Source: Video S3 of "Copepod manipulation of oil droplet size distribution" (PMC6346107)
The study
The authors incubated adult females of the marine calanoid copepod Paracartia grani, a suspension feeder, for 24 h in filtered seawater with oil droplets and no algal food. The droplets, about 16 µm across and close to the size of an algal prey cell, were made in a microfluidic device from a non-toxic paraffin oil with the surfactant Tween 80. Droplet sizes were compared with those in vials without copepods.

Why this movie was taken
The available text does not describe it; it appears to accompany the study as a direct view of one copepod with oil droplets. It is a single panel with a dark background, apparently fluorescence, showing one animal in green, yellow, orange and red; the only label is "Strickler Lab". The species is probably P. grani, but this is not confirmed. The dye, what each colour reports, the frame interval and the scale are not given.
Question the movie was meant to answer (inferred): where are the bright objects relative to the animal, and do their position, shape, size or number change over time?

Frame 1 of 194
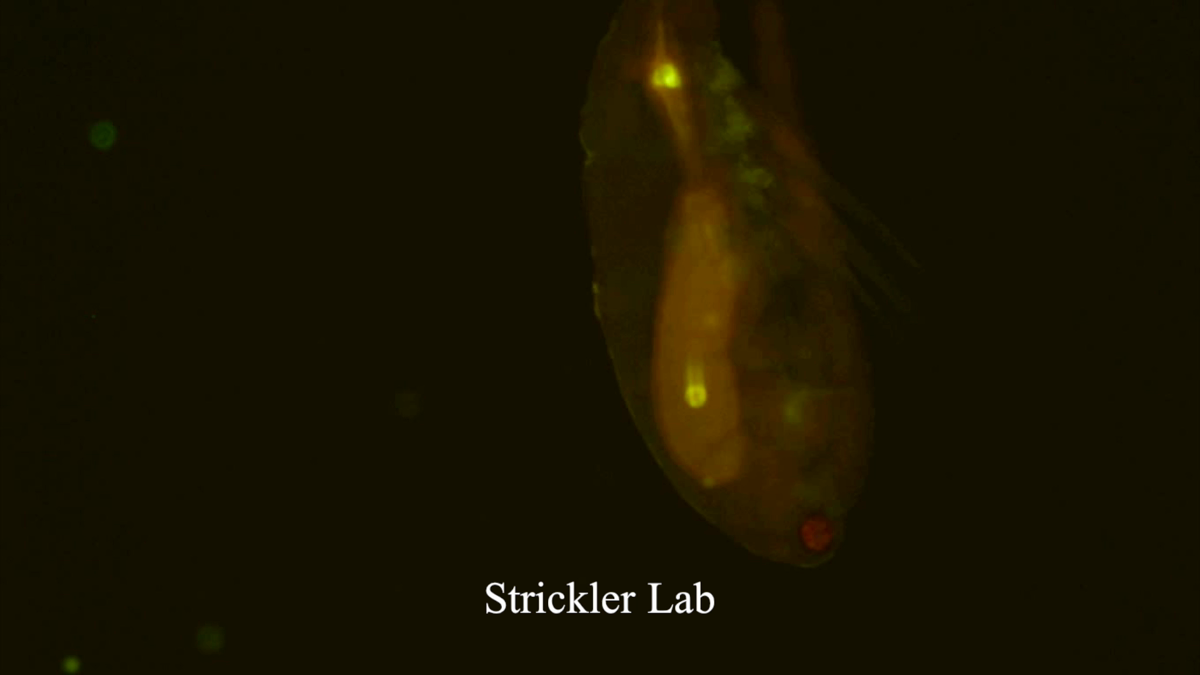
The animal is a copepod seen from the side, probably an adult *P. grani* female. The single pigmented naupliar eye marks the head, and the swimming legs lie folded forward along the ventral side, their bases toward the tail and their setae pointing headward. In calanoids, the feeding appendages draw water toward the mouth and capture food-sized particles; the related *Acartia tonsa* has been shown to swallow crude-oil droplets [PMC4078238]. Swallowed particles pass through a short oesophagus into the midgut, where muscle contractions probably mix and move the contents before the hindgut expels them in faecal pellets. A droplet about the size of an algal cell could enter by this route, and gut churning might shear it into smaller ones, so the movie can test where the oil goes and whether it changes.

The body wall is transparent enough to show a broad, glowing anterior midgut that narrows into a thin posterior gut. One sharply rounded object lies in the broad part and a brighter pair sits in the narrow part, so this animal has probably already swallowed oil droplets. Similar round bodies, probably uneaten droplets, are suspended in the water. The midgut object trails a streak along the gut axis, which hints at movement within the lumen, though image blur must be excluded. The diffuse patches beside the posterior gut are irregular, more like autofluorescent tissue than oil. One frame cannot show breakup or transit.

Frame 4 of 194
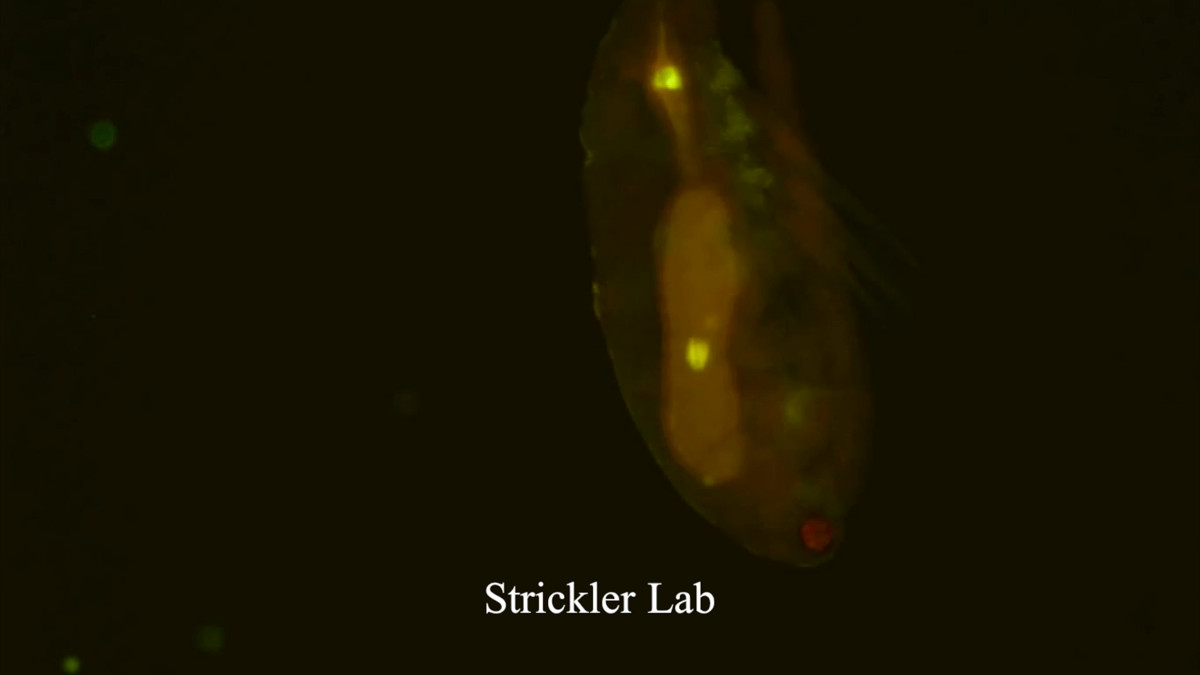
The copepod's midgut is contracting and carrying its contents along the lumen. The broad midgut now has a waist near mid-length, while the part behind it, tapered before, has filled out into a rounded bulge. The probable oil droplet has moved toward the tail and lies at this waist. The eye, body wall and suspended droplets have stayed put, so the gut moved it, not a shift of the whole animal. Probably circular muscle in the gut wall is squeezing fluid backward and the droplet rides with it. This supports the earlier hint of motion along the gut axis.

A faint spot just behind the droplet and another at the gut's front tip did not move, so they are probably attached to the wall or lie outside the flow. The droplet looks lengthened and streaked, but motion blur could do this, so it is not evidence of breakup. One stroke cannot separate transit from back-and-forth mixing; the bright pair in the posterior gut barely moved.

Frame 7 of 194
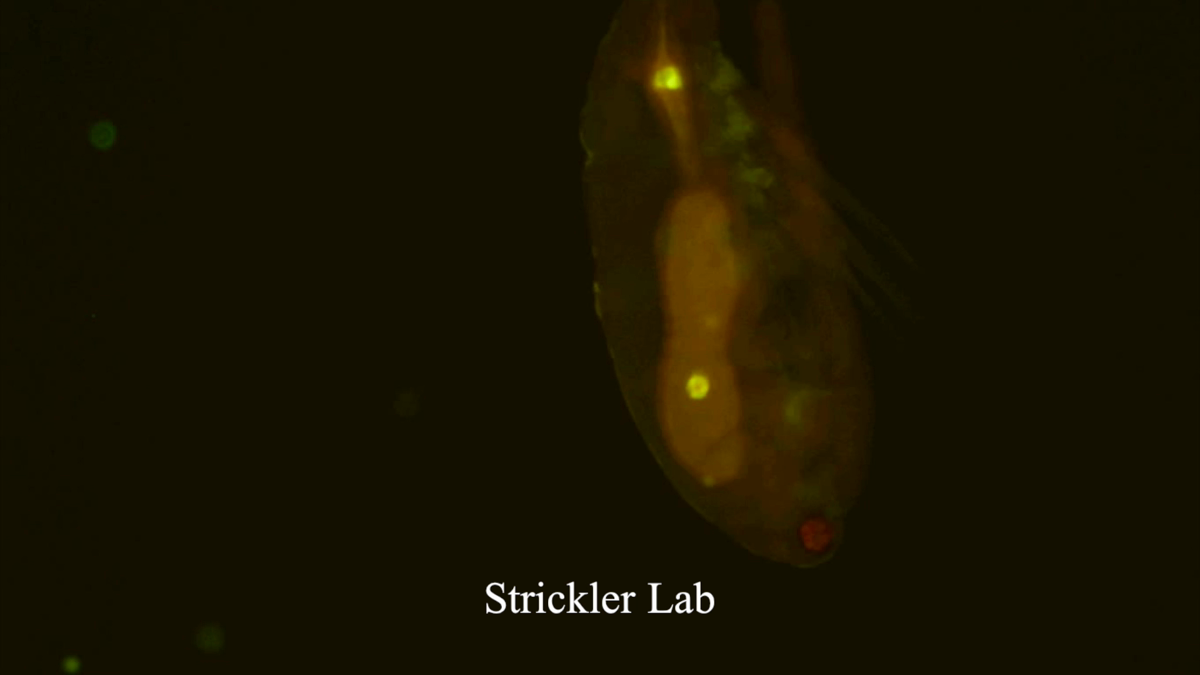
The midgut has reversed the flow of its contents. The droplet, carried tailward in the last interval, has now been pushed back toward the eye and sits inside the front chamber. The waist stays at the same level and about the same width, while the chamber in front of it has swollen by about a tenth and become rounder. Probably muscle in the wall behind the waist has squeezed fluid forward and the droplet rides with it, although that part of the gut has slimmed only slightly. Movement both ways within a few frames favours mixing over one-way transit; such motion would probably stir food with digestive enzymes.

The droplet is now a single round body no wider than before, so its earlier stretched look was probably motion blur, and it has not visibly broken up. Its dim centre could be dye concentrated at the surface or simply a focus effect. The faint spot behind it again stayed put, as did the bright posterior pair, so this stroke did not visibly reach the posterior gut.

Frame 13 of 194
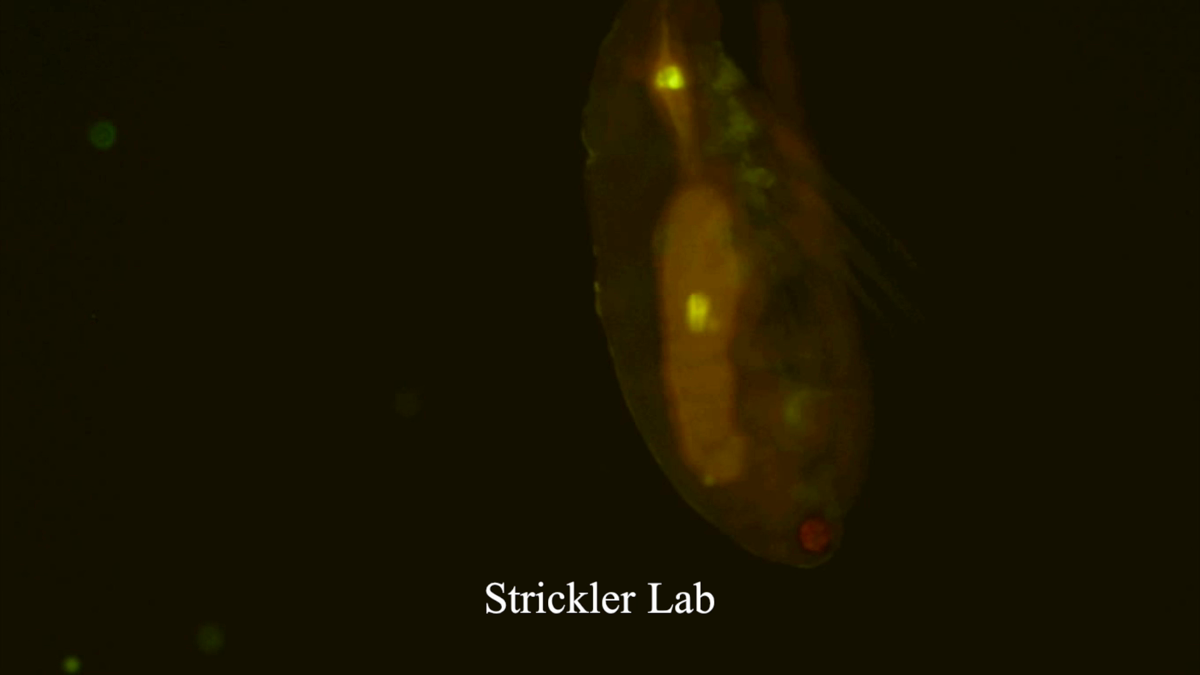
The front of the midgut has now squeezed, sending its contents toward the tail again. The chamber nearest the eye, swollen before, has become a narrower tube with faint crosswise creases, the waist in front of mid-length has opened out, and the rear chamber is slightly fuller. The droplet has travelled back through the former waist to about mid-midgut. Probably successive bands of circular muscle are tightening around the front half, and the creases may mark those bands or folds in the lining. A second reversal strengthens the case for back-and-forth mixing.

Partway through, the droplet looked like a dumbbell, but each end was as wide as the original and it is again one slightly stretched body. Two equal daughters should each be narrower, so this was probably one moving droplet recorded at two positions, not division. The faint spot beside it and the posterior pair stayed in place, so there is still no visible onward transit.

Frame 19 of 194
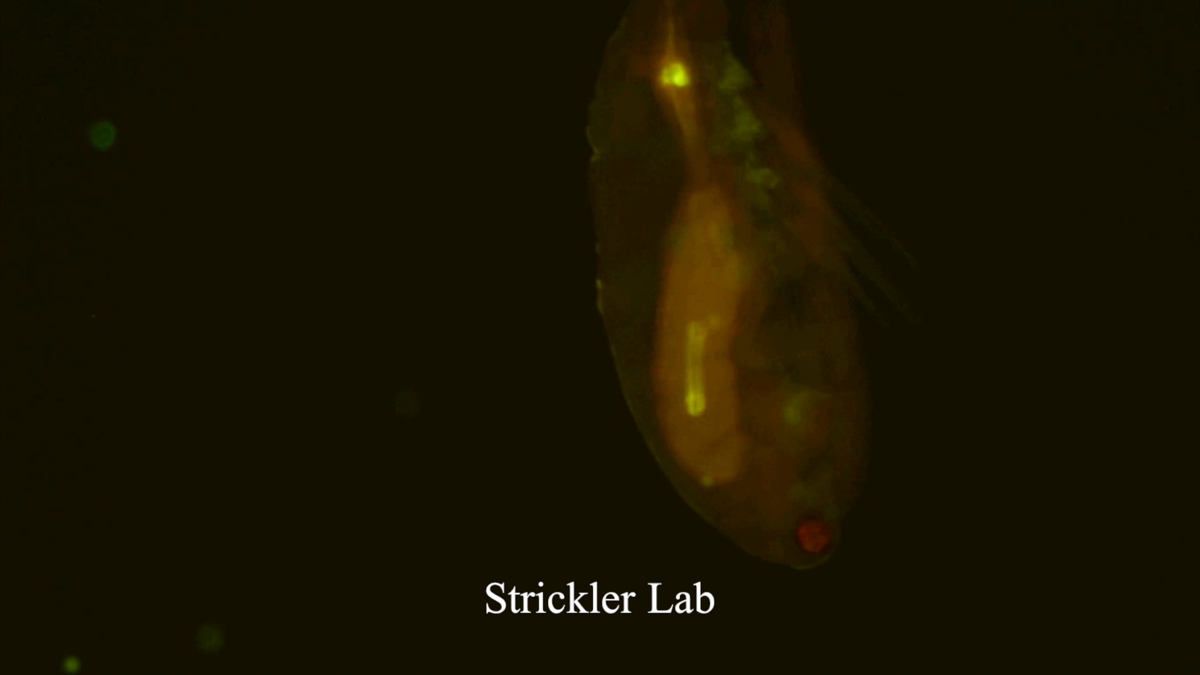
The midgut is still churning its contents. Its front half, narrow and creased before, refilled into a round chamber while the droplet moved headward. A crosswise crease near mid-length briefly marked a waist behind it, supporting the idea that the creases are contracting muscle bands. That waist has now relaxed, the front half stays wide, and the tailward end has tapered. Probably the posterior wall is squeezing as the front relaxes, so fluid shuttles between them.

The droplet moved fast enough to smear into a streak covering much of the distance between its last two positions. The streak is dimmer than the compact droplet but nearly as wide, whereas a droplet truly drawn out would become much thinner, so this is probably motion blur rather than oil stretching. Its brighter headward end may mark a pause or turning point, but the direction is uncertain. The faint neighbouring spot remained in place, and the posterior pair shows no progress along the gut, so neither breakup nor transit is established.

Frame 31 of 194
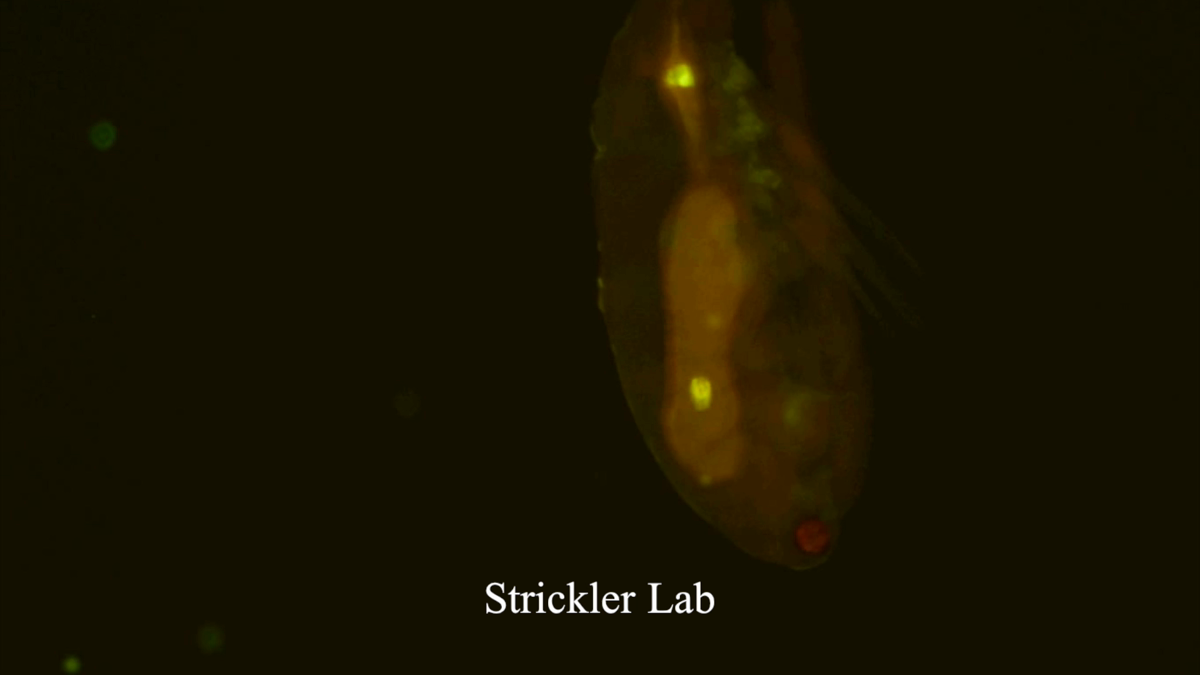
The midgut has swung back the other way: its tailward half, tapered before, has refilled into a rounded bulge, while the wall around the middle has drawn in to a neck behind the front chamber. Probably the posterior muscle relaxed as a band nearer the head tightened, pushing fluid tailward. The neck loosened briefly and then tightened again, so the contractions appear to repeat at nearly the same place.

The droplet stayed near this neck and shifted by only about its own diameter, much less than in earlier strokes. It may sit close to where opposing flows turn around, or these contractions may be weaker.

It became double-lobed as the neck loosened, then returned to one compact body of its former width. A lasting division would have left two narrower droplets, so this again favours motion during exposure. The posterior pair shifted only slightly, together with the surrounding body, so the gut has mixed its contents without visible onward transit.

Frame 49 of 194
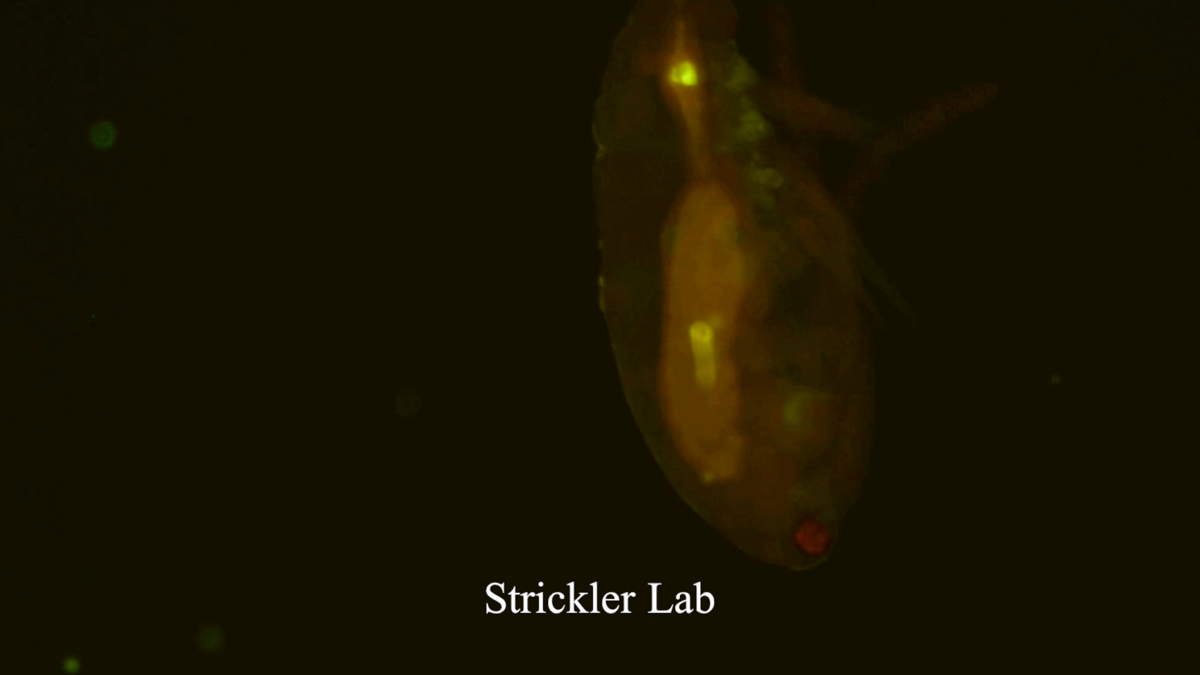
The midgut has settled into a steady back-and-forth rhythm. Three times the droplet sat as a compact round body in the front chamber, and three times it was then swept tailward as a streak, the last two strokes being longer and ending almost at the same level, beside the fixed faint spot. A waist behind the front chamber opened with these strokes and re-formed between them, so a band of circular muscle probably tightens and relaxes there as the head end squeezes. The small shift in the previous interval was therefore not a lasting weakening. The droplet changes ends from each recorded image to the next, the fastest alternation this recording can show, so the true beat could be quicker.

After each streak the droplet regained its round outline and width, which strongly favours motion blur over stretching or breakup. The streak's brighter tailward end is probably where it slowed or turned.

A swimming leg has just swung away from its folded position on the ventral side, and a longer, unbranched appendage, perhaps an antennule held back along the body, has swung out with it and crosses its tip. The body stayed in place, and the posterior pair shows no clear onward transit.

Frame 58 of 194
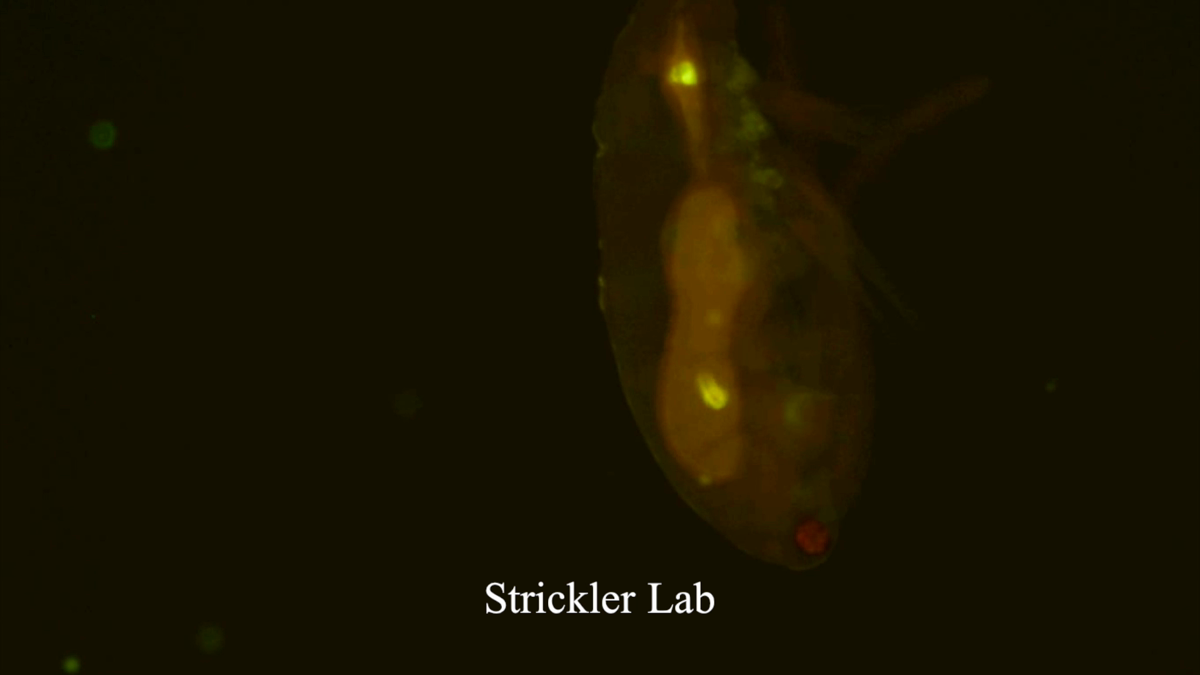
The midgut has sent its contents headward again and is tightening its waist near mid-length. The droplet left the turning point beside the fixed faint spot and returned to the front chamber as a round body of its former width, which again argues that the long streak was motion blur. The front chamber then slimmed for a moment, leaving the gut more nearly tubular, and filled out again as the waist tightened close to the faint spot. This fits circular muscle repeatedly squeezing at nearly the same place and displacing fluid into the chamber on either side.

The droplet is seen only in the front chamber after its return, although a quick excursion between recorded images could be missed. It came back more than half its own diameter closer to the ventral wall than where it left, and its new short streak is oblique. The flow therefore probably has a component across the gut, perhaps a swirl as fluid enters the chamber, which would help mixing. The droplet looks intact. The posterior pair remains in place, with no visible transit.

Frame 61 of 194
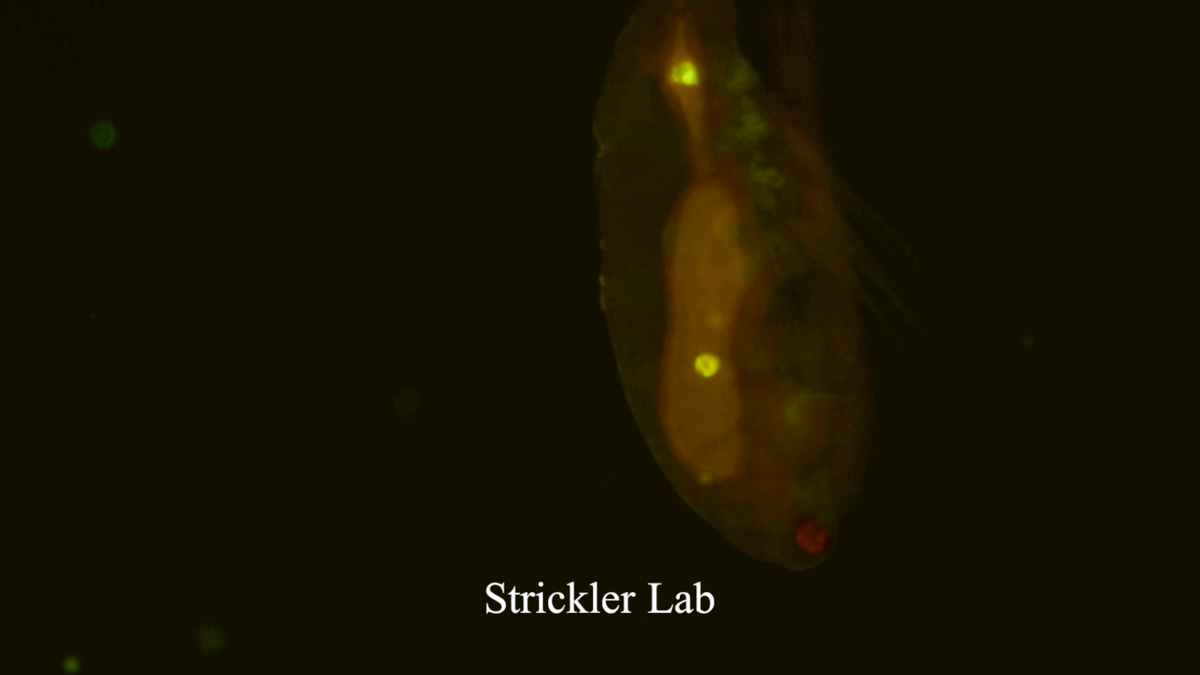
The midgut is easing its waist, and its contents have drifted a short way tailward. The narrowing near the fixed faint spot is slightly wider and the front chamber slightly slimmer, though the waist is still there. Probably the circular muscle at the waist let go a little and some fluid moved back from the front chamber. The droplet shifted by only about its own diameter and stopped two diameters short of the faint spot, so this is a small or early stroke.

The droplet is again one round body with a bright rim, confirming that its oblique streak was blur. That still leaves an off-axis flow likely, but gives no sign of breakup. The posterior pair did not advance.

The swimming leg has folded forward against the body again, so its setae once more point headward, and the longer appendage beside it now lies back along the body. A small particle off the ventral side moved tailward and nearer the animal while more distant droplets stayed put, so these limbs or the feeding appendages may have stirred the local water.

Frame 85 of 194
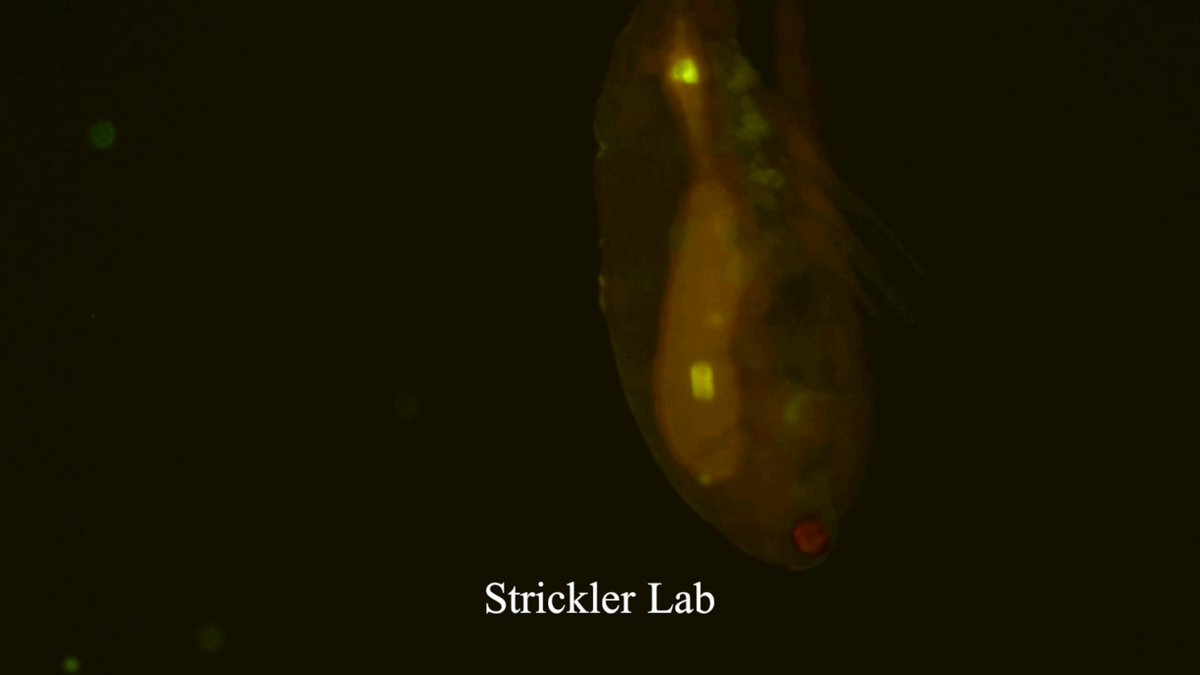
The midgut is still mixing, and its strokes went from weak to strong. At first the droplet held about two of its diameters headward of the fixed faint spot, barely moving even though the tailward end tapered sharply; the front tip slimmed too and the middle filled, so both ends probably squeezed together and their flows cancelled there. The droplet then swung tailward to the spot, returned headward, went back to the spot and was sent headward again. Its headward returns stop short of the deep front-chamber positions it reached earlier, so its range has begun to shift toward the tail.

The gut's shape explains the stronger swings: the tailward half tapered when the droplet went headward, and refilled, with the neck re-forming, when it returned. The posterior wall is probably squeezing fluid into the front half, then relaxing as the fluid comes back.

A small particle beside the ventral surface was swept far tailward and then stopped, while distant droplets stayed still, so a limb probably made a brief beat.

The droplet's present streak has two bright edges along the gut axis, as expected if a bright-rimmed sphere is smeared lengthwise by motion. It regained a round rim between strokes, so there is still no sign of breakup. The posterior pair moved only slightly, along with the body around it.

